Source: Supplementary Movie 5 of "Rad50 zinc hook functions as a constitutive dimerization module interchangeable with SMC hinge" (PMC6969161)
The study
The authors use high-speed atomic force microscopy (AFM) to film single purified Mre11/Rad50 complexes from human, yeast and bacteria in solution. A complex holds two Mre11 and two Rad50 molecules. The Rad50 heads, with Mre11 bound, can form a large globular domain; each Rad50 has a coiled-coil arm about 50 nm long, with a zinc-binding "hook" at its far end. Rad50 molecules can pair at the heads and at the hooks.

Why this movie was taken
It is part of the description of the wild-type human complex without its third subunit, Nbs1, and without ATP. The proteins were made in insect cells, incubated on bare mica so that they attached partially, washed, and scanned in buffer. There is no fluorescent label: colour is surface height, with brighter presumably taller. Single panel, 200 ms per frame, clock printed from 0 to 39.6 s. A 25 nm scale bar is printed in the first frame. The field may shift, leaving black margins.

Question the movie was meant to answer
How do the globular domain and the arms of one complex change in shape and position over time, and which parts stay connected?

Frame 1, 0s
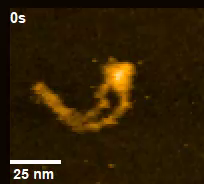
Mre11/Rad50 is a DNA-repair complex that, in cells, recognises and helps process and tether broken DNA ends. Mre11 supplies the nuclease. Rad50 is an SMC-like ATPase whose heads bind Mre11 and whose long antiparallel coiled coils end in zinc hooks. In other work, ATP binding clamps the Rad50 heads together, and hydrolysis lets them part. Here ATP and Nbs1 are absent, so any motion should be driven by thermal fluctuation, restrained by mica and perhaps nudged by the tip. The experiment asks which contacts hold the dimer together while the rest of it flexes.

At the start the complex looks like a single closed dimer. The heads and Mre11 sit together in one tall globular domain about 15 nm across, with no gap resolved between the two halves. Two coiled coils leave it separately, enclose a narrow opening, and meet roughly halfway along. From there they run side by side as one thicker rod, bent sharply relative to the head-proximal part. The contour from globule to far tip is about 55 nm, close to one arm length, so the tip is probably where the paired hooks lie, though the hooks themselves are not resolved. The inner arm looks thinner and uneven, perhaps because it is mobile or loosely attached.

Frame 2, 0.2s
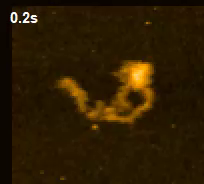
The dimer keeps all its connections while its coiled coils flex, as expected of thermally driven arms only partly held by mica. The whole complex lies about 10 nm from its previous position, but with no fixed landmark, diffusion cannot be separated from stage drift, so the changes in shape are more informative.

Next to the globular domain, the two arms now bow apart around a rounder opening. Farther out, the inner arm sags toward the outer one and nearly splits the gap in two, so the coils can probably touch and part at several places rather than at one fixed junction. The paired distal rod stands more steeply at the bend, bringing its tip slightly closer to the globule, and remains unsplit, consistent with joined hooks.

The globule stays single, so the heads and Mre11 show no sign of parting. The low spur on its side and the small stub at the bend could be mobile protein segments or scan-line noise; one frame cannot decide.

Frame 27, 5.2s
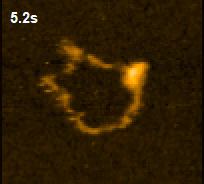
The two coiled coils have come apart along almost their whole length, turning the rod-like dimer into a wide ring still joined at one undivided globular domain. For nearly 4 s their pairing opened and closed repeatedly. At 0.4 s the distal rod split into a slit while its tip stayed joined, as expected of joined hooks beyond weakly paired coils. The inner arm curled beside the globule at 1.6 to 2.2 s, which probably explains the earlier spur as slack in that arm. The arms lay together again at 2.4 s, and at 3.4 s they were close along most of their length. By 4.4 s the inner arm had peeled away, and it has since swung across to the opposite side of the opening. The mid-arm pairing therefore looks weak and reversible, with thermal bending and loose mica attachment probably enough to undo it, although tip force could contribute. The outer arm moved less, so it is probably held better by mica.

At 4.4 and 5 s the arms still met at a distal corner, as joined hooks should. Now, one frame later, a faint, broken segment bridges only part of the way to that corner. A mobile stretch of arm that was poorly traced is likelier than hooks that opened, though the hooks themselves are not resolved.

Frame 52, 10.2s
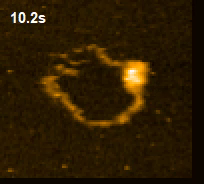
The dimer keeps its open-ring form for another 5 s, held at the undivided globular domain and, most of the time, at the hook ends. By 5.4 s, one frame later, the mobile arm again reaches the sharp hook corner, so the gap at 5.2 s was more likely a poorly traced mobile segment than hooks that stayed apart. At 7.6 s, where both arms trace cleanly, the ring measures about 105 nm around, as expected of two 50 nm arms joined end to end. At 8.6 s the mobile arm swings outward and its distal half is missing, but the connection is back by 9.2 s. Either the hooks opened and rejoined, or that half moved too fast to trace.

The mobile Rad50 arm bends at changing places. It kinks inward near the globule at 6 s, then repeatedly folds outward partway along, probably at a flexible break in the coiled coil. Now its distal half appears only as offset streaks, as expected if it shifts between scan lines. The better-held arm briefly flattens and recovers. The rod does not re-form in this interval, so mid-arm pairing is not readily regained here, perhaps because mica holds the arms apart.

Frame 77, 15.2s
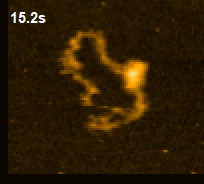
The dimer stays a ring through most of this interval, but the Rad50 arm that mica seemed to hold better is now moving as well. At 10.4 s, one frame after the streaks, the mobile arm's distal half is traced again down to a sharp hook corner, favouring fast motion over open hooks. That arm then swings between an open bend and a sharp fold partway along, pinching almost into a hairpin at 14.4 s, as a flexible coiled-coil break would allow.

The far side of the ring, probably around the hooks, alternates between a jagged trace, as at 10.8 and 13 s, and a clean sharp corner, as at 14.2 s, so its mobility is intermittent rather than a lasting change. At 14.8 s the better-held arm drops out for a stretch partway along. Now it bows inward, narrowing the opening, and its middle appears as a doubled, broken trace. That stretch has probably come off the mica and shifts between scan lines. Hook opening is less likely because the gap seems to lie within the arm, though the hooks are unresolved and the tip may contribute.

The heads and Mre11 remain one globule with both arms attached, making this the steadiest connection.

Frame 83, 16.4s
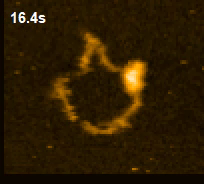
The ring recoils to its open form within 0.2 s: the better-held Rad50 arm, bowed inward and broken in its trace at 15.2 s, is a smooth outward curve by 15.4 s. This supports brief release from mica rather than a lasting break or opened hooks.

The mobile arm keeps hinging roughly midway along. It pinches into a small loop at 15.4 s, opens into two fairly straight limbs at 15.6 and 16.2 s, and is sharply folded again now, with a short projection at the fold. Recurrence at about the same place strengthens the case for a flexible break in the coiled coil; the projection may be a tightly closed fold, or a segment moving during the scan.

Gaps appear in either arm, move and close within a few frames, so fast motion explains them better than dissociation. The jagged far corner, about equally distant along both arms, is probably the hook region fluctuating while joined. The globule remains undivided.

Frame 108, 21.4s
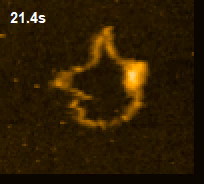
The dimer remains a ring for most of another 5 s, but both Rad50 arms now show strong local bending. The mobile arm folds repeatedly, collapsing into a compact knob at 18.8 and 19.8 s before reopening into the two limbs of a sharp hinge. The hinge now lies about a third of the way from the globule, with limbs of about 20 and 36 nm. Human RAD50 is known to have two interruptions in its coiled coil that allow rapid, even sharp bending (PMC10418313), so a flexible break is a reasonable explanation, though the bend cannot be placed in the sequence here.

The better-held arm breaks up or kinks in its hook-proximal half at 17.2 and 18 s, recovers in between, regains a smooth arc by 18.8 s, and now juts inward there again with a small gap. That return suggests a second weakly adsorbed, perhaps intrinsically flexible, site; tip force could contribute.

The mobile arm's trace fades beside the globule at 18 and 19.8 s, and its hook-side half is nearly lost at 19.6 s, but each gap closes within a frame or two, so rapid motion is likelier than detachment. The far corner sharpens and blurs without visibly splitting, consistent with joined hooks. The globule stays whole, so bending does not pull the heads visibly apart.

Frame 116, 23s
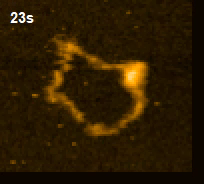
The dimer briefly looks like an open ring and then closes again, showing that a mobile Rad50 arm can vanish from the trace without leaving the complex. At 22.4 s that arm bunches up near the globule. By 22.8 s only a short stub ending in a knob remains, with a jagged clump at the hook corner, and now the arm spans the whole distance again. Rapid motion of a segment free of mica probably explains the gap, although brief hook opening and rejoining cannot be excluded.

The reconnected arm bends about halfway along, about 30 nm from the globule instead of 20, and its hook-side limb zigzags between scan lines. Flexibility therefore probably extends over a stretch or lies at two sites.

The better-held arm loses its inward kink by 21.6 s. At 21.8 s a wide stretch of its middle is missing, it is traced again by 22.2 s, and it drops out once more at 22.4 s before returning by 22.8 s. Such rapid loss and return again suggests repeated brief release from mica. The globule stays whole throughout.

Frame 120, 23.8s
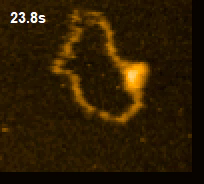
The ring goes through a rapid collapse and re-extension, showing how far the Rad50 arms can travel while the heads stay together. At 23.2 s both arms break up in the trace. At 23.4 s the mobile arm is crumpled into a short knob close to the globule, joined to it only faintly, and at the hook corner the two arm ends look offset. The contour is closed again by 23.6 s, still streaked at that corner. Fast motion between scan lines probably explains the offset, though hooks opening and rejoining within a frame or two remains possible.

By 23.8 s the mobile arm stretches into a tall hairpin of two long limbs, of roughly 30 and 35 nm, turning about halfway along, which supports the second bending site. The hook corner has swung with it and lies about 60 to 70 nm along either arm, as expected of joined hooks.

The better-held arm is drawn inward and bends sharply near the globule, so only part of it can be held firmly by mica. The globule's own motion cannot be read from its steady place in the picture, because the field is re-centred on it.

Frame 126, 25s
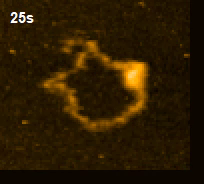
The ring narrows and springs open again within about a second, its arms moving together around one undivided globule. At 24 s the whole hook side swings in toward the globule, and the mobile Rad50 arm's two limbs meet around a tiny loop with a short tail beyond. By 24.2 s they have separated into a long, narrow ring, so the contact was fleeting, or an apparent crossing made by motion during the scan.

The hook corner is back out by 24.4 s, and the ring is rounder from 24.8 s. Both arms now converge there on a sharp point, supporting joined hooks. The better-held arm loses its middle at 24.6 s but is traced smoothly now, again suggesting brief release from mica.

The mobile arm bends about 40% of the way along, but its visible path, about 50 nm, is shorter than the nearly 70 nm at 23.8 s. The streaked side projection at the bend may hold the slack, although motion could also have exaggerated the earlier length.

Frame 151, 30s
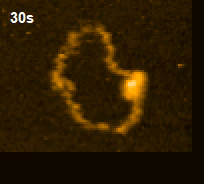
The dimer repeatedly collapses and reopens over this interval, but ends as a wide closed ring. The mobile Rad50 arm opens its bend by 26.6 s, then at 26.8 s the better-held arm's hook-side half kinks inward and breaks up, recovering into a round ring by 27 s. At 27.6 s the mobile arm draws in to a narrow hairpin with its limbs almost touching. One frame later the dimer collapses: the hook side lies beside the globule, and the other arm folds sharply close to it. The ring stays narrow until about 28.6 s and is wide again by 29 s. At 29.4 s the mobile arm lies almost straight across to a clump at the hook corner, leaving a small half-ring, and it rises again by 29.6 s. Such swings of both arms within 0.2 s show that much of the dimer is free of mica.

Now the mobile arm is a broad arch of about 63 nm, matching the other arm's 59 nm, so joined hooks at equal distances still fit. It turns both close to the globule and about halfway along, again favouring distributed flexibility.

At 29.2 s this arm shows a gap of about 5 nm beside the globule, but it is joined again at 29.4 s, so fast motion remains likelier than head detachment. The hook corner appears as a tiny loop at 27.6 s, perhaps the paired ends bowing apart or motion during scanning; no lasting separation follows. The globule stays undivided.

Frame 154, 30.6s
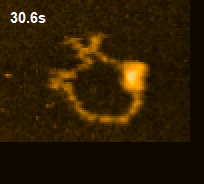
The mobile Rad50 arm folds back on itself within about 0.4 s, turning the wide ring into a smaller one while the dimer keeps its globular domain. The arm is still a tall arch at 30.2 s, with a short-lived knob beside the globule, probably a segment caught moving. By 30.4 s it has crumpled into a small clump of loops and its link to the hook corner is missing. Now the link is back, and its two limbs meet or cross with two tails beyond. The tails are probably the sides of a loop whose apex moved too fast to trace, since a broken coiled coil would be unlikely to rejoin so readily.

The other arm fragments in its hook-side half at 30.4 s and is smooth again now, so it probably left the mica briefly.

The hook corner looks forked, then doubled around a narrow slit. The paired ends may be bowing apart, but motion between scan lines could look the same, and brief hook opening at 30.4 s cannot be excluded. The heads show no visible separation.

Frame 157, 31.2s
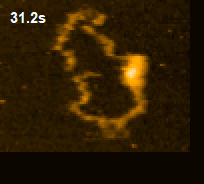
The dimer recovers from the fold and its mobile Rad50 arm opens from a hairpin into a tall, broken arch, apparently because much of both arms is free of mica. At 30.8 s that arm ends its near-globule limb in a knob, and by 31 s its two limbs meet at one hairpin apex. This supports reading the earlier tails as sides of an untraced loop. The hook corner is a single sharp point at 30.8 s, so its slit was probably motion or brief bowing.

At 31 s the corner blurs into a clump beside the hairpin, and the other arm's hook-side half turns jagged. Now the other arm kinks inward, with a second faint trace along its middle. How far the arms reach cannot be trusted in this frame: the globule too is drawn out, to about 14 nm against its usual 10 nm in the same direction, while the scanned field shifts by about 8 nm. Movement of the whole complex under the tip therefore probably stretches the image by about a third.

A small gap interrupts the ring near where the hooks should lie; hook opening is possible, but motion during the scan explains it equally well. The globule remains undivided.

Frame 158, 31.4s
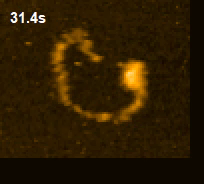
The dimer is a rounder ring again one frame later, and the visible break moves from the hook region to the mobile Rad50 arm's root. The globule has returned to its usual length, so part of the apparent shortening is the end of the stretched scan and not the arms recoiling. The hook side is now traced without a gap. The sharp corner has flattened into a smooth curve with only a slight offset, roughly equally far along both arms, where joined hooks would be expected. This favours motion over lasting hook opening at 31.2 s, although opening and rejoining within a frame cannot be ruled out.

The mobile arm's broad, faint apex is probably still moving. The arm stops about 7 to 8 nm short of the globule, which carries a small spur facing it. A similar gap at 29.2 s closed again, so an untraced segment is likelier than lost head attachment.

The other arm has lost its inward kink and faint second trace, probably by settling back onto mica, with one small gap remaining. The globule stays undivided.

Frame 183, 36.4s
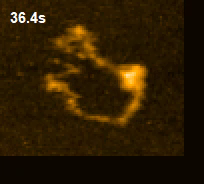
The dimer cycles between open and collapsed rings while the heads stay together. A thin link joins the mobile Rad50 arm to the globule again by 31.6 s, so its root was probably untraced at 31.4 s, not detached. The arm collapses at 33 s into a clump at the hook corner, leaving a small half-ring, and the ring is wide again by 33.6 s. At 34.8 s its limbs meet around a tiny loop with tails beyond, as at 24 and 30.6 s. Such recurring contacts that soon release suggest brief self-touching, or crossings created by motion during the scan.

The whole hook side swings from frame to frame. It is drawn out and well away from the globule at 35.2 s, jagged at 35.6 s, and close in at 35.8 s, when the mobile arm stands up as a narrow spike. Now the mobile arm's apex is bunched into a loop, and only streaks link it to the hook corner. Hook opening is possible, but similar gaps have closed before.

The other arm bends sharply about a third of the way from the globule at 32.2 s and again now, about 18 nm along it each time. The mobile arm has folded at a similar distance, so both identical coiled coils may share a flexible site, though a mica contact could also fix the bend. The globule stays undivided.

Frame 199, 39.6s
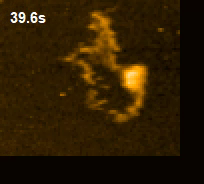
The dimer ends the movie as it has behaved throughout: both Rad50 arms keep reshaping, while the globule stays undivided. At 37 s the mobile arm ends in a small knob, separated from the globule by a gap of about 7 nm, half the globule's width. The arm is linked again in the next frame, at 37.2 s, breaks into beads at 37.4 s and runs firmly into the globule at 37.6 s. The globule does not visibly shrink or split, so an untraced, fast-moving root is likelier than a lost Rad50 head, though brief release cannot be excluded.

The hook corner shows small offsets at 38 and 39 s but is nearly continuous at 38.6 s, about 65 nm along either arm, again fitting joined hooks in motion.

By 39.6 s the hook side has swung toward the globule. The mobile arm's two limbs meet near their base and run up into a narrow spike, so this is one arm folding on itself, not the original rod re-forming. The other arm, smooth at 39.4 s, is broken through its middle, probably loose from mica again. Overall, the heads with Mre11 are the steadiest contact, the hooks probably the second, and mid-arm pairing the weakest.

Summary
Mre11/Rad50 combines a head module with two long, flexible coiled coils that can pair along their length and at zinc hooks, which could let it reach and tether DNA. Without ATP or Nbs1, the motion here is probably thermal, limited by mica and perhaps nudged by the tip. At 0 s the dimer is closed: one undivided globule, a narrow opening, and a paired distal rod. The arms part and re-pair until about 4.2 s, lying close along most of their length at 3.4 s. They then separate for good, and by 5.4 s they form a ring that measures about 100 to 120 nm around when well traced, as expected of two arms joined at their ends. The rod does not re-form in any later frame. One arm then folds, collapses and reopens repeatedly, for example at 14.4, 23.4, 29.4, 30.4 and 33 s. The other often curves smoothly but bows inward or drops out at 15.2, 21.8, 26.8 and 39.6 s, probably after leaving the mica. Most trace gaps close within a frame or two, so fast motion explains them better than dissociation. At 39.6 s the globule is still whole, with one arm folded into a spike.

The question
The movie answers this partly. It clearly shows the arms changing from rod to ring (0 to 5.4 s) and then reshaping within single frames (15.2–15.4, 27.6–27.8 s), while the globule stays undivided. Both arms keep returning to the globule, despite gaps of several nanometres at 29.2, 31.4 and 37 s, each closed within a frame. The hooks probably stay joined: a corner about equally far along both arms persists (16.4, 30, 38.6 s). In the authors' movie of a hook-deficient mutant, by contrast, the two arms point in unrelated or opposite directions, and the isolated human zinc hook binds zinc very tightly (PMC9569753). Brief opening at 8.6, 30.4 or 31.2 s still cannot be excluded, since 0.2 s frames blur fast arms. The globule's own travel is unclear, because the field is re-centred on it while the borders shift by well over 10 nm. At 31.2 s such a shift also stretched the whole complex.

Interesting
Arm pairing is lost without visible separation of the heads. Rod and ring may therefore be alternative states, with mica trapping the ring. In a second human complex filmed by the authors, the arms stay close beside the heads, and the loop beyond opens and closes again, so pairing is not always lost for good. I am confident of the opening but unsure of its cause. Many molecules should be filmed on different surfaces and at different tip forces, with arm crosslinking in solution as a check.

Both arms sometimes bend about 20 nm, or a third of the way, from the globule (the mobile arm at 21.4 s, the other at 32.2 and 36.4 s), and the mobile arm also bends about halfway (23 and 23.8 s). Human RAD50 is known to have two coiled-coil interruptions that allow sharp bending (PMC10418313), which could act as joints, but this movie cannot show that the bends fall there. Confidence is moderate, since mica contacts could also fix bends. Curvature could be mapped across many molecules, then the breaks stiffened by mutation.

The two identical arms differ in mobility for most of the movie. Uneven adsorption is likeliest; asymmetric heads are possible. Confidence in a biological cause is low. Marking one arm and comparing surfaces, with and without ATP, would test whether the difference follows the protein or the mica.

